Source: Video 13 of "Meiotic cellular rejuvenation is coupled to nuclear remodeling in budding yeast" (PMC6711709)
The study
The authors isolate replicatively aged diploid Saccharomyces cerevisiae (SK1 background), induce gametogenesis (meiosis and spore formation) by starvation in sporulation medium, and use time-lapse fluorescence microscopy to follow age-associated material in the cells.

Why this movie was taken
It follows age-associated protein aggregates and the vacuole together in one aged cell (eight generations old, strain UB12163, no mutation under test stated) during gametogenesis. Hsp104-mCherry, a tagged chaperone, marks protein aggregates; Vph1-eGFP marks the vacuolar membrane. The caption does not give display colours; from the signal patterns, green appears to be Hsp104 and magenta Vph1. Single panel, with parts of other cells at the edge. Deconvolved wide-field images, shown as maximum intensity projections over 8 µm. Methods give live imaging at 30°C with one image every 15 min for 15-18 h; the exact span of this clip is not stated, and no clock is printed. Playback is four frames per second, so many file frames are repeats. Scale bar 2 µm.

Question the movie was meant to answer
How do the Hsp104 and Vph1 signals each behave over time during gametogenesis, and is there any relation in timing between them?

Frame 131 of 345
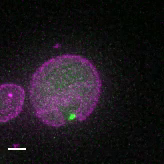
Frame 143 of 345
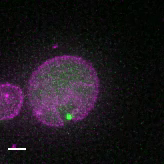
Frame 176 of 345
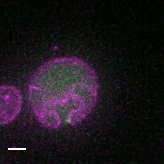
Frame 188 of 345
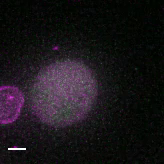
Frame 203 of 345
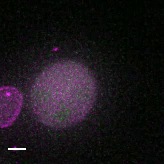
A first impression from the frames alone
The aggregate loses Hsp104 in steps before the vacuole outline collapses. Seen: the focus is compact and bright at frame 157, clearly dimmer at 167, a faint remnant at 176 and gone by 186-188. The Vph1 outline is still closed at 176 and lost at 186. The dimming therefore starts one or two imaging steps before visible lysis. Known: rupture of the mother's vacuole in late gametogenesis releases proteases. Inference: small leaks may come before the collapse, or chaperone release or disaggregation may be a separate earlier step. Refocusing or turning of the aggregate is unlikely, because the vacuole folds become sharper at the same time.

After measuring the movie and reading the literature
Aggregate fades before the yeast vacuole visibly bursts
In one ageing yeast cell the clump marked by the chaperone Hsp104 fades to a third over the last images before the vacuole outline disappears, and the authors' own data already show the clump gone at least one image before the outline in 48 of 100 cells; why it goes first is untested.

Late in yeast gametogenesis the mother cell's vacuole bursts and its proteases digest what the spores left behind. The first reader saw an age-associated aggregate, marked by Hsp104, fade before the vacuole outline vanished, and suggested an early leak or a separate release step. No test of either cause can be made on this file: it has no luminal marker, second aggregate marker, protease mutant or raw stack.

The fading is real in this cell, 1 of 1 with both markers. The file contains 46 images 15 min apart, and the outline is lost at frames 180-187, time 0 of Fig. 7C. Focus intensity is 80% of the preceding baseline at -45 min, 68% at -30, 33% at -15 and nil at 0. Measured against the whole earlier record, which wanders more, the -45 value is only about 2.4 SD low; -30 and -15 are secure. Rim contrast and total Vph1 hold until -15 and fall at 0. Bleaching is too slow and the neighbouring cell stays equally sharp.

Several measurements go against a simple story. The main aggregate vanished within one image in 2 of 2 other movies where it was excluded from spores, although a faint second focus in video 1 faded gradually. Neither has a vacuole marker. Vacuole texture sharpens in the upper half of this cell as well as beside the aggregate, and the spot moves, so a change in depth or tilt is not excluded; narrowing of the spot argues against defocus. Total Vph1-eGFP shows no early dip.

Protease leakage before the membrane marker disperses is the favoured cause, at about 0.4, supported mainly by established knowledge and by one spore-enclosed aggregate that survives. Chaperone release or disaggregation would look the same here, because the released protein would add about one grey level per pixel.

The lead is already in the source paper. Fig. 7C shows this cell with a faint spot and intact vacuole at -15 min, and the Fig. 7D source data score 48 of 100 aged cells as cleared by -15 and 99 by 0. By that scoring this cell clears at 0. The text calls the events coincident. A later study of cortical ER, at 30 min steps, also reports coincidence.

What is left as new is one within-cell intensity curve: a small lead for faster imaging, not a finding.

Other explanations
(1) Hsp104 release or disaggregation without vacuolar proteases, about 0.3. For: 7 of 100 cells clear by -90 min. Not discriminated: total green falls no faster than its bleaching trend; about 6,000 units spread over 4,500 px is about 1 grey level per pixel, so release and destruction look alike.
(2) Movement towards the edge of the 8 x 1 um stack, or tilt, about 0.2. For: the cell is about as wide as the stack is deep (18 px = 2 um), the spot moves, and texture sharpens across the whole cell. Against: the spot narrows rather than blurs and the neighbour is steady. Raw stacks needed.
(3) Uptake into the vacuole by closing folds, about 0.08. Red signal at the spot rises 94 to 112, but mCherry should remain visible there.
(4) Bleaching, below 0.02. Display saturation cannot make the fall to 33%.

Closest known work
Nearest: PMC6711709, the source paper (opened). Same cell, same markers, timing in 100 cells; it scores presence or absence, so the intensity curve inside one cell is all that is left as new. PMC8562846 (opened, passages): cortical ER lost at vacuole lysis in meiosis, 100 cells, 30 min steps, reported as coincident; different cargo. PMC6993124 (opened, passages): review of programmed vacuole rupture in meiosis. PMC7529410 and PMC9754704 (opened, word search only, no match). Eastwood 2012 and Eastwood and Meneghini 2015 were not found and not read, so earlier leakage data there cannot be excluded.

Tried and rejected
Bleaching, repeated frames, wrong cadence and residual focus at 0: rejected. Vph1-eGFP dip as an early pH signal: none seen before 0; the fall at 0 is confounded by projection. Local fold reorganisation beside the aggregate: dropped as support, because the upper half sharpens too. Comparison of aggregate and nucleoporin timing: dropped, since strain, age, tag and cell sets differ. Video 12 nucleoporin sum: dropped, contaminated by a neighbour. Automatic tracks in videos 1 and 10 after the focus is lost pick other objects and were ignored; video 1 was re-measured by position.

